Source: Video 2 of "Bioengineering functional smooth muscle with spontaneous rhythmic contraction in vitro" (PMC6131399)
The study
The authors isolate mixed cells from the intestinal muscle layers of 7 to 10-day-old C57BL/6 mice (smooth muscle cells, interstitial cells of Cajal, neuronal cells) and test whether a layer of STO cells, mouse embryonic fibroblasts treated with mitomycin C, helps keep them functional in culture.

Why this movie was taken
It records the unsorted cell mixture, without GFP, after about a week on STO cells. It is a single grey transmitted-light panel with no fluorescent marker, so brightness does not report any molecule. Cells were kept in 15% FBS medium for the first 4 days, then in FBS or F12 medium; the caption does not say which applies here. The methods give 5.0 Hz acquisition at 680 × 512 pixels for recordings of this type, which would make 177 frames about 35 s, but timing is not stated for this file. No clock or scale bar is visible. The small dark object left of centre is not identified.

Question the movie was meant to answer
What, if any, movement does the cultured cell layer show, where in the field, and with what timing?

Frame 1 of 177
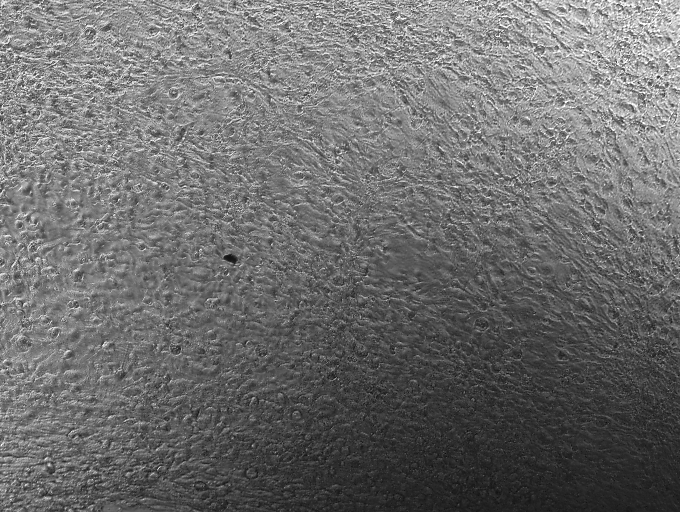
The intestinal muscle cells have formed a crowded, essentially continuous sheet after about a week on the STO fibroblasts. Many cells are elongated and lie side by side in streams that change direction across the field, while rounder, refractile cells, perhaps loosely attached or dying, are scattered among them. In transmitted light, shape alone cannot separate smooth muscle from interstitial cells of Cajal (ICC), neurons or the feeder fibroblasts.

In intact gut, ICC generate rhythmic depolarizations through calcium release and the calcium-activated chloride channel ANO1. These slow waves spread electrically to smooth muscle, where L-type channels admit calcium, calmodulin activates myosin light-chain kinase, and actomyosin shortens the cell; enteric neurons adjust the output. Smooth muscle cells in ordinary culture tend to lose their contractile proteins and become fibroblast-like, so the experiment asks whether the STO layer, whose division is blocked by mitomycin C, preserves function.

Mechanical coupling matters here: a shortening cell should tug its neighbours and the material attached to them, including perhaps the unidentified dark object. The aligned, contiguous cells could transmit such force, but one still frame cannot show whether they are contracting or at rest. Repeated displacement and return would point to rhythmic contraction; steady shift of the whole field would suggest drift.

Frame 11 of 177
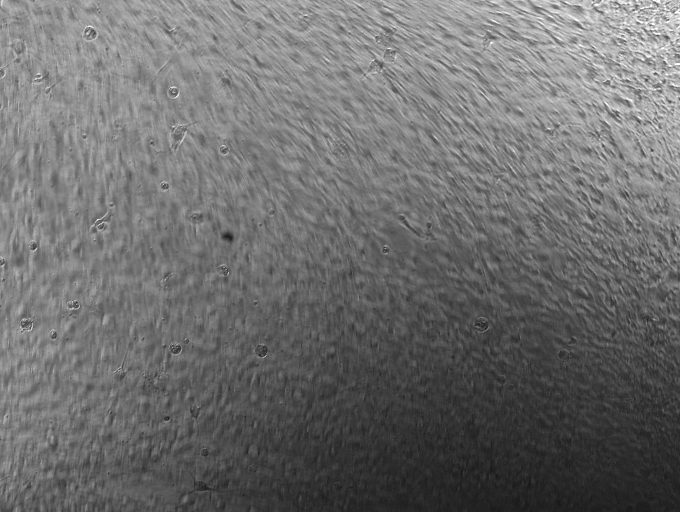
The muscle-cell sheet abruptly pulls past a layer of cells that stays put, probably because it contracts as a unit. The attached dark object creeps slightly and ever more slowly at first, then from about frame 9 is drawn much faster toward the top of the field. The sheet smears along its direction of travel, first on the left. By frame 11 only the far upper right is fairly sharp, because it has hardly begun to move. Many rounded and branched cells keep their positions and sharp outlines while the sheet smears over or beside them, so neither drift of the dish nor refocusing explains the shift.

If acquisition was 5 Hz, the fast phase has lasted about 0.4 s and is still speeding up. Coordinated actomyosin shortening could drag a poorly anchored sheet, with the left-to-right order, a delay of one to two frames, reflecting spreading excitation or merely uneven attachment. Sudden peeling under stored tension is an alternative; return to the starting position would favour contraction. Some rounded cells are therefore not loose on the sheet but probably anchored to the dish.

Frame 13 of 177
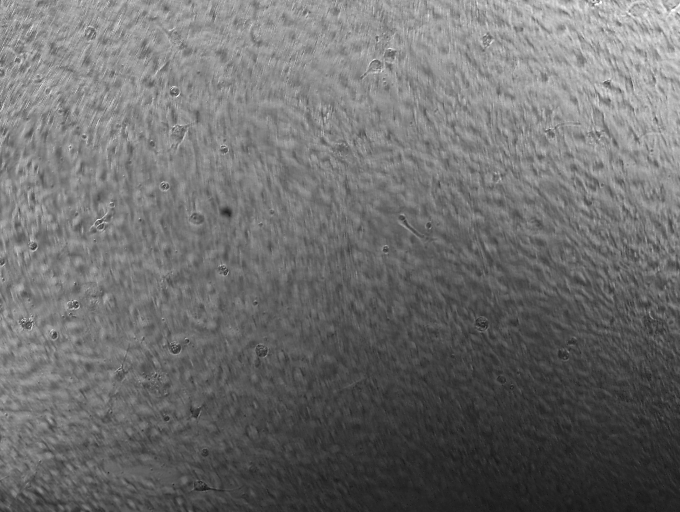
The sheet is still pulling in one direction, and the movement has now reached its upper-right region, the last part to start. The dark object advances by similar steps in both intervals, still toward the top of the field and with no sign of return, so its movement has neither peaked nor reversed. The sheet's texture smears at the upper right while branched and rounded cells there show through without changing position, which shows that this part too is now sliding over an anchored layer.

The left side has travelled at least twice as far as the right, so the sheet is shearing as it moves, as expected if force or attachment is uneven. The upper left is already slowing, and some anchored cells there become obscured again, while the lower left just begins to turn leftward. The pull is therefore not one uniform tug, and more than one group of muscle cells may be shortening. The left-to-right order fits spreading contraction, but a progressive peel driven by stored tension would look the same. Relaxation back to the starting position remains the deciding test.

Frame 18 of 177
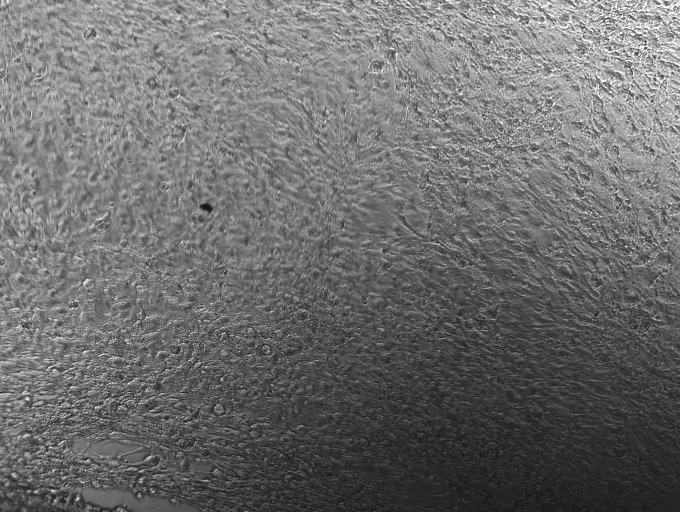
A second pull, toward the left, takes over in the lower half of the sheet just as the upper half begins to relax. From about frame 13 the lower tissue swings left about as fast as the first pull moved it upward, and it is furthest left and highest only at frames 17 to 18. The dark object, between the two regions, slows on its way toward the top, turns back toward the bottom at about frame 15 and slides left throughout, so its path is the sum of two actions. At 5 Hz, the upward rise took roughly 1.2 s, and the leftward pull began about 0.8 s after it. A separate group of muscle cells firing slightly later would explain this; one contraction spreading through differently aligned cells is the alternative.

The upward reversal weakens one-way peeling, although elastic recoil remains possible. Each region sharpens as it comes to a stop: the upper regions first, then the lower left, while the upper left smears again as it moves back. Anchored cells keep their positions but become obscured. At the lower left, tightly packed cells border smooth, elongated openings. One was faintly visible at frame 13, so fresh tearing is not shown; these gaps may be where the sheet is weakly anchored and free to move.

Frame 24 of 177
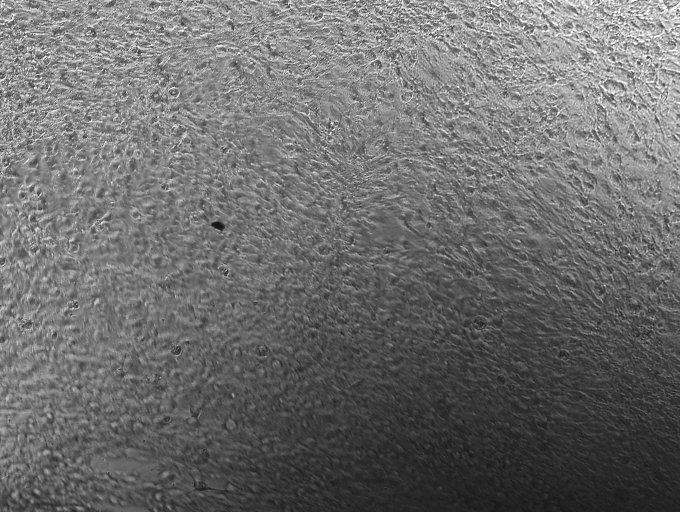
The sheet is settling back toward its earlier position, as expected if its muscle cells are relaxing. The dark object moves toward the bottom throughout, and after about frame 19 its leftward slide gives way to steady rightward motion. Both components of the pull are now reversing, in small and slightly shrinking steps, much slower than the fast phase. An opening and a ring-shaped cell at the lower left travel the same way, while a rounded cell between them and the dark object stays fixed, so the sheet itself is moving over anchored cells.

Smooth muscle cannot push itself long again. As calcium falls and phosphatase dephosphorylates myosin, stretched attachments probably draw the sheet back, so elastic recoil would be part of relaxation rather than a rival to it.

Recovery is also uneven in time. The upper left slows and sharpens while the lower left, almost still at frame 18, moves back faster and faster and smears, letting anchored cells show through. Relaxation at the lower left thus lags, as expected where the later leftward pull was strongest. The object is still moving at frame 24, and one cycle cannot show rhythm.

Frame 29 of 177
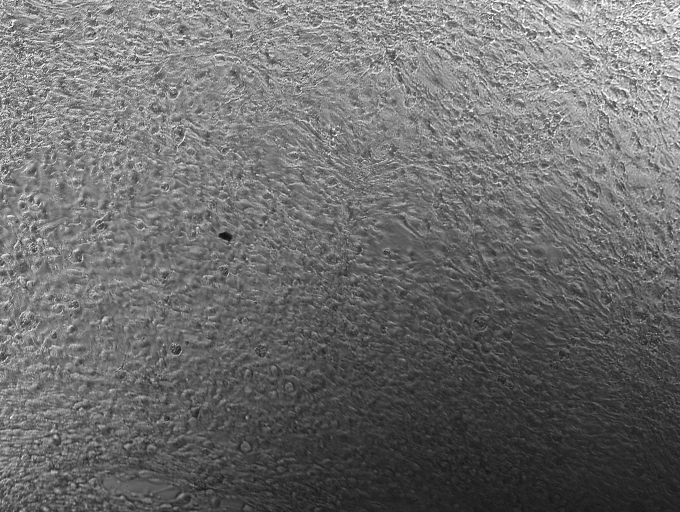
The sheet is still relaxing, and it now visibly lengthens rather than just sliding back. The ring-shaped cell at the lower left travels about twice as far toward the bottom and right as the dark object, so the tissue between them lengthens by roughly 6%, almost to the length it had before the first pull. Rounded cells beside them stay fixed, so stage drift cannot account for this. As myosin stops holding tension, this tissue gives back shortening that the upper sheet released earlier, probably because the lower half was pulled later. Looser attachment there could add to it. Neither this local difference nor the speed identifies the cells that drove the pull.

The lower left also slows, with tightly packed cell rows sharpening by frames 27 to 29 and hiding the branched anchored cells there. It is therefore close to the end of its recovery.

The dark object's steps keep shrinking but have not stopped, as expected when elastic recoil runs down. No second pull has begun, so rhythm remains untested.

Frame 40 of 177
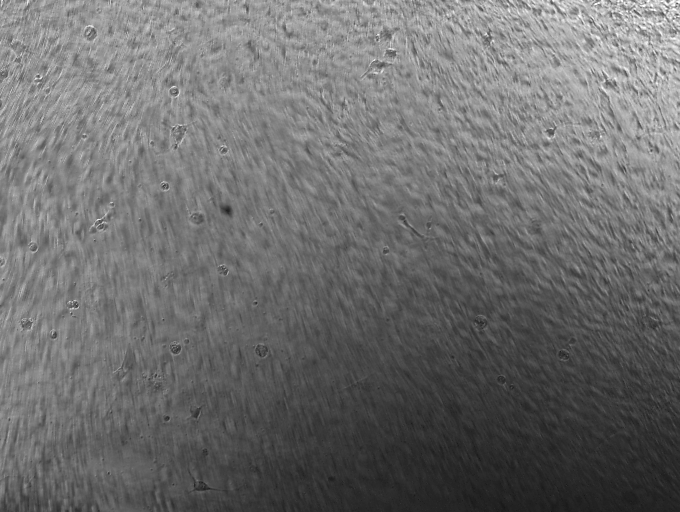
The muscle-cell sheet is contracting a second time, so the first pull was not a one-off peel, but the contraction now starts in a different place. Recovery runs down first, with the dark object almost still from frames 33 to 36, as expected once myosin has released its tension. At frame 37 the upper middle and upper right are already moving toward the top and the lowest tissue is starting to the left, while the upper left is still sharp and at rest. By frame 39 the upward pull has crossed to the left, the reverse of the first pull's left-to-right order. A fixed path of excitation or fixed attachments alone would not reverse the order, so the muscle can probably be activated from more than one site.

The dark object starts upward at frame 38 and jumps by frame 40. Anchored rounded and branched cells reappear in their old positions as the sheet smears past them.

The two upward onsets are about 28 frames apart, roughly 5.6 s if 5 Hz applies. The lower-left tissue, pulled left from frame 13, is pulled left again from frame 37, 24 frames later (4.8 s). ICC pacemaking could set such intervals, but so could spontaneous smooth-muscle firing or neurons, and one interval of each kind does not establish rhythm.

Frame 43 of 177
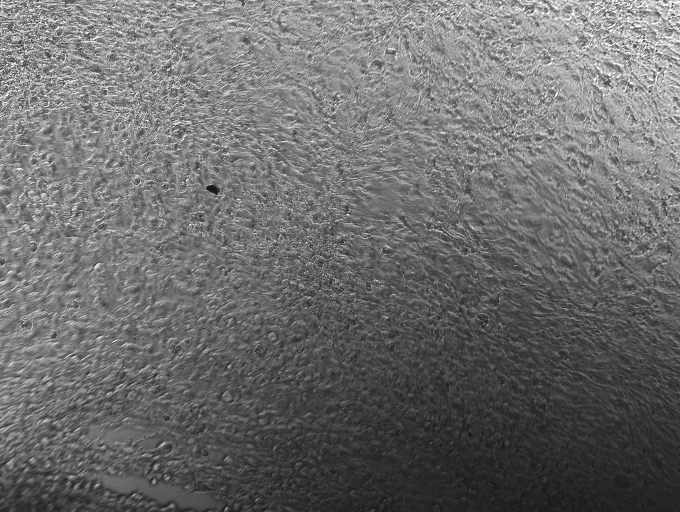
The second contraction is losing speed and nearing its limit. The dark object still moves toward the top and left, but its steps shrink about fourfold from frame 40 to 43, over roughly 0.6 s at 5 Hz. It has not turned back, so relaxation is not yet shown. Such braking is expected when shortening muscle pulls against increasingly stretched attachments, possibly with activation already fading.

The upper regions slow first and the lower left last, as in the first cycle. The sheet sharpens in that order and hides the anchored cells, some of which remain recognizable in place. Since the upper right also started first, the contraction seems to pass from top to bottom, each part stopping in turn. Tissue in the field also draws together, shortening by about 3% both along and across the pull, so some of the active muscle probably lies within view. Cells bordering the lower-left openings also ride toward the top, bringing tissue from beyond the field's lower edge into view. The openings recur with similar form, so they are probably lasting gaps in the sheet.

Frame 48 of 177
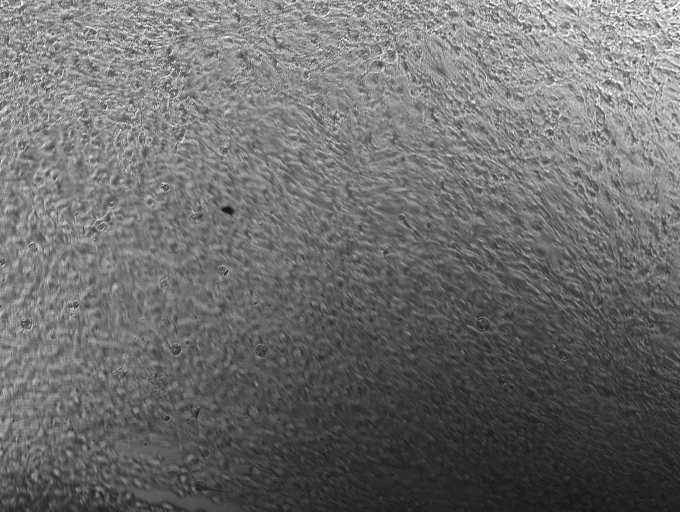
The sheet's second contraction has given way to relaxation, completing another pull-and-return turn like the first. The dark object stalls at frames 43 to 44, then heads back toward the bottom and right, its steps growing until about frame 47 and then levelling off. This is expected if myosin tension falls progressively, letting stretched attachments recoil faster than the remaining force can resist. Unlike after the first peak, no leftward slide persists, because this time the leftward pull began together with the upward one, so the return is more directly reversed.

The lower-left cells already move rightward at frame 44, when the object has hardly moved, so the leftward pull lets go there a frame or two earlier. The openings then follow toward the bottom and right. Rounded and branched anchored cells stay fixed and show through as the left and centre of the sheet smear past them.

The two upward peaks lie about 28 frames apart, matching the onset spacing (5.6 s at 5 Hz). That agreement fits a repeating cycle, but a third contraction is needed to test regularity.

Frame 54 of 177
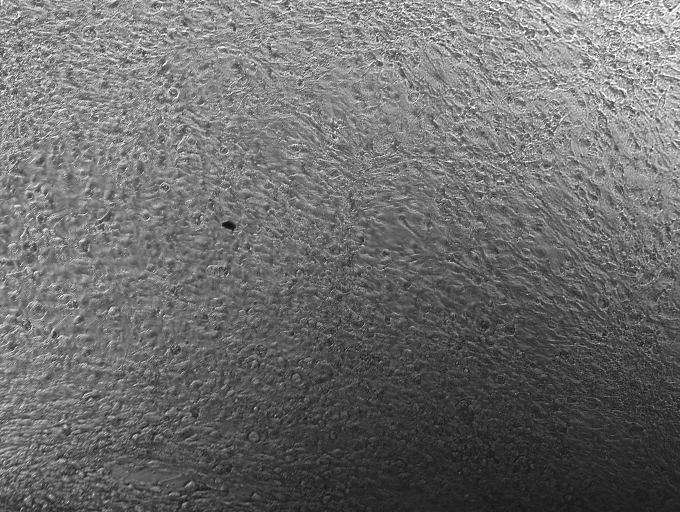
The sheet continues its second relaxation and re-extends in the same uneven way as the first time. The dark object keeps moving toward the bottom, with steps that fall to about a third by frame 54, as expected when stretched attachments recoil and the remaining elastic force runs down. The ring-shaped cell at the lower left travels about 1.5 times as far, so the tissue between them lengthens by about 4%, close to the first cycle. That repeat suggests a lasting property of this region, probably looser anchorage or later release, rather than an accident of one pull.

The lower-left cell rows slow and sharpen from about frame 51, while anchored cells there become harder to see without shifting. The middle left stays soft even when the sheet is nearly still, so the cells there probably lie at a slightly different height.

No third contraction has begun. If the interval between upward pulls holds, one should start near frame 65; if the shorter leftward interval repeats, near frame 61.

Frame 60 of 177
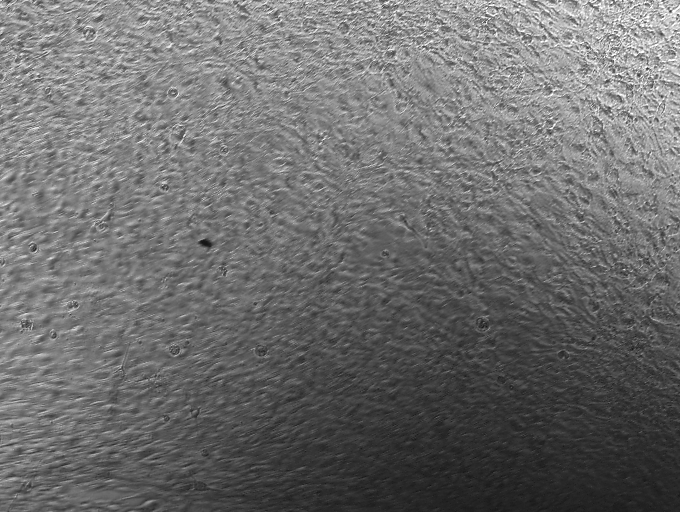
The sheet is pulled a third time, but now toward the left and bottom, without the upward pull that dominated the first two contractions. The dark object creeps toward the bottom until frame 56, then accelerates left and downward from frames 57 to 60 without turning back. Relaxation alone would not explain this, since its steps had been shrinking. Anchored cells stay put and show through as the sheet above them smears along the new direction.

The whole field starts within about a frame, but the lower left moves many times farther than the far upper right, so tissue across the field is stretched along the pull by several per cent. The muscle that shortens therefore probably lies at or beyond the lower-left edge, and most tissue in view is carried passively. Sudden release of tension on the opposite side is an alternative. The lower half was also pulled left during the first two contractions, so this is probably the same muscle acting without the group that pulls upward.

No upward pull has appeared. Leftward onsets now fall near frames 13, 37 and 57, spaced 24 and 20 frames (4.8 and 4 s at 5 Hz). Two muscle groups or excitation sites, the leftward one more regular, now look likelier than a single fixed source.

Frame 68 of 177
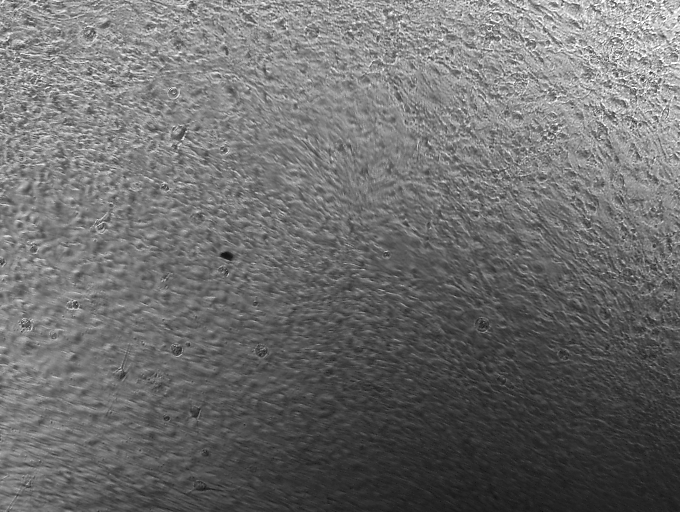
The sheet's third pull toward the left gives out, and the tissue swings back to the right. The dark object brakes sharply after frame 61, is at its leftmost around frames 61 to 63, then speeds up rightward until about frames 65 to 67 and eases only slightly by frame 68. The leftward pull thus peaks about 18 to 19 frames after the second peak, roughly 3.7 s at 5 Hz.

Fading contraction with recoil of stretched attachments could explain the swing. However, the lower-left tissue returns almost as fast as it was pulled, unlike the slow recoveries of the first two beats, and by frame 68 it has passed the point where this pull began. A new pull toward the lower right may therefore be adding to the recoil. The object keeps moving toward the bottom throughout, so only the sideways part is reversed. The downward movement that I assigned to the third pull may also partly be release of tension toward the top.

The sheet sharpens near the turn, then smears along a new slope at the lower left, matching the object's changed direction. Branched and rounded anchored cells there reappear in place, so the sheet is again sliding over them rather than drifting with the dish.

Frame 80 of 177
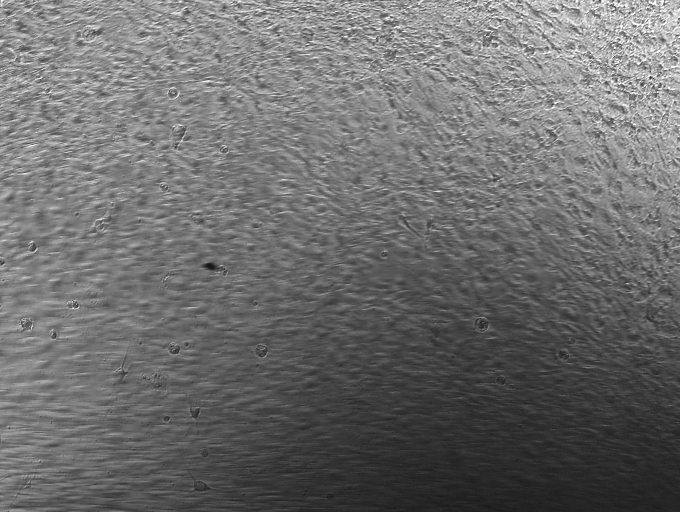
The sheet rests briefly, then contracts a fourth time, again toward the left and slightly toward the bottom. The dark object's rightward swing nearly stops by frame 70 and only creeps until frame 76, while the whole sheet stays sharp and hides most anchored cells. The lower-left tissue pauses well to the right of where it stood before the third pull and at the start. Simple recoil should not carry it past rest, so the pause does not rule out a second pull that is still being held.

By frame 78 the object has turned left and downward, and it moves much faster by frame 80. Starting near rest, this downward movement is hard to attribute to leftover upward tension. The whole field starts within about a frame and is stretched along the pull, with the far upper right moving least, so muscle at or beyond the lower left is probably shortening again. The smear on the left turns from oblique to nearly horizontal, suggesting that the balance of force shifts during the pull. Anchored cells reappear in place.

The last two onsets are about 21 frames apart, roughly 4.2 s at 5 Hz, close to the preceding interval. That supports recurrent excitation, whether from ICC, smooth muscle or neurons.

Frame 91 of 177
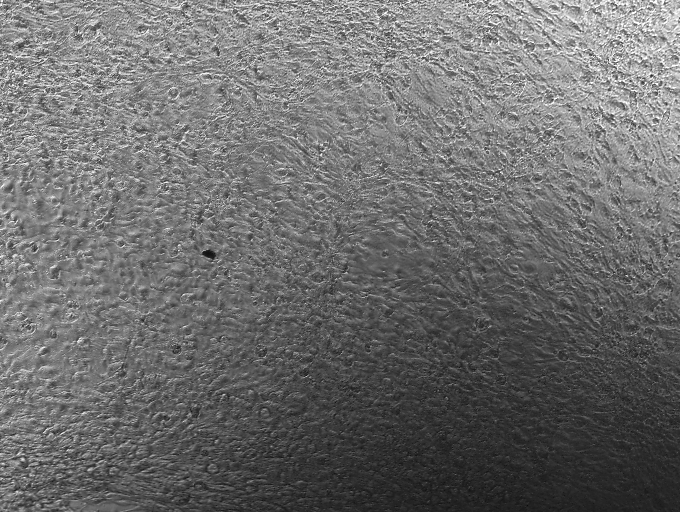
The sheet's fourth contraction ends and the tissue relaxes in the direction opposite to the pull. The dark object makes its last large leftward move by frame 82, stalls at frames 82 to 84, then returns toward the right and top. Both components now reverse together, unlike after the third contraction, which strengthens the case that the downward part of this pull was active shortening rather than released tension.

The return is several times slower than the pull, and its steps shrink by frame 91, as expected when myosin tension fades and stretched attachments recoil with dwindling force. As motion slows, the packed rows of cells sharpen from the upper field to the lower left and obscure the anchored cells, which remain in place. The middle left stays soft, so the sheet there probably still sits at a different height.

The third and fourth leftward peaks are about 21 to 22 frames apart, roughly 4.3 s at 5 Hz, close to their onset spacing. No fifth contraction has begun.

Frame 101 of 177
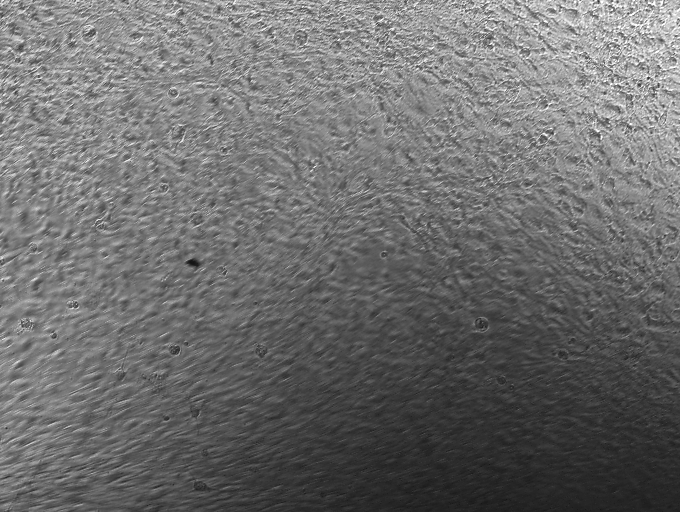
The sheet contracts a fifth time, again toward the left and bottom, after a slow recovery that had nearly finished. The dark object only creeps right and slightly toward the top until frame 98, then turns by frame 99 and is well to the left and lower by frame 101, with no return yet. This onset comes about 21 frames after the fourth, roughly 4.2 s at 5 Hz. Leftward pulls at nearly equal spacing now support rhythmic excitation, though they cannot say whether ICC, smooth muscle or neurons set it.

At frame 99 the lower left is the most heavily smeared because it moves fastest, not because it moves first: the object and the rest of the sheet start in the same frame. The field is again stretched along the pull, and the far upper right moves least. The active muscle therefore probably lies at or beyond the lower left, with tissue in view drawn along almost at once. Rounded anchored cells reappear in place. The object's path dips more steeply toward the bottom than in the fourth pull, so the set of cells shortening, or their relative force, probably varies between beats.

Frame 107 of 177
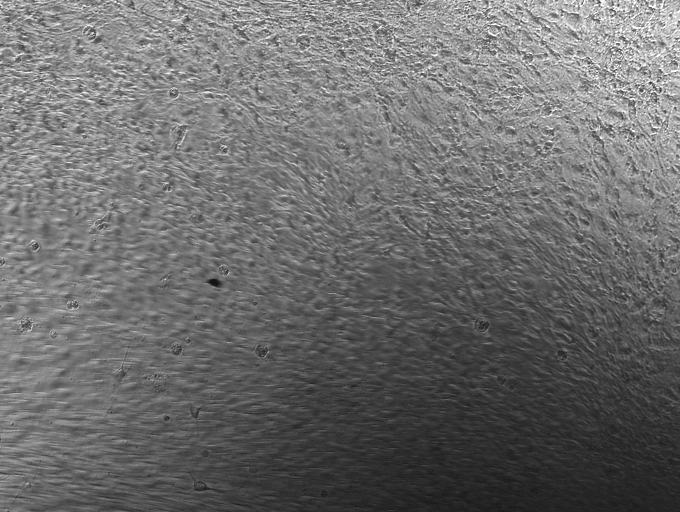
The sheet's fifth leftward pull gives way, and the tissue swings back to the right while still being drawn toward the bottom. The dark object is leftmost at about frame 103, then moves right in growing steps that level off by frame 107. Its downward motion dwindles without reversing. This resembles the third beat, not the slow, directly reversed fourth. Muscle groups pulling in different directions, with slightly different timing, would explain a curved path; a fresh pull toward the lower right cannot be excluded.

The lower-left cells sharpen briefly at frame 103 as tissue right of the object smears vertically. They then smear almost horizontally over fixed anchored cells. The sheet therefore does not turn as one rigid unit: recoil probably starts early at the lower left while tissue nearer the centre is still pulled down.

Leftward peaks remain about 20 to 21 frames apart (roughly 4 s at 5 Hz), so the beat interval is steadier than the movement pattern it produces.

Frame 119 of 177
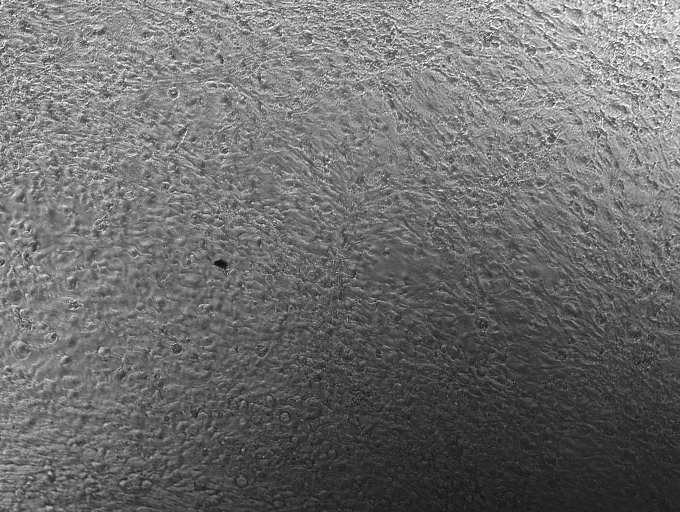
The sheet finishes its rightward swing and then recovers slowly toward the top, so the fifth beat relaxes in two stages. The dark object's rightward steps shrink until about frame 111. It then turns toward the top and slightly left in small, even steps that ease by frame 119, passing over a rounded anchored cell that stays in place. Slow recoil as myosin tension fades would explain this upward return.

The leftward turn is informative: viscous drag should prevent tissue this small from overshooting by inertia, so the swing was probably not simple recoil. This strengthens the alternative of a weaker pull toward the lower right, now itself relaxing, although uneven recoil in the surrounding sheet remains possible.

The lower-left cell rows lose their sideways smear and sharpen by frame 111, again obscuring anchored cells, while the middle left stays soft. No sixth fast pull has begun; the 20-to-21-frame interval predicts one around frame 120.

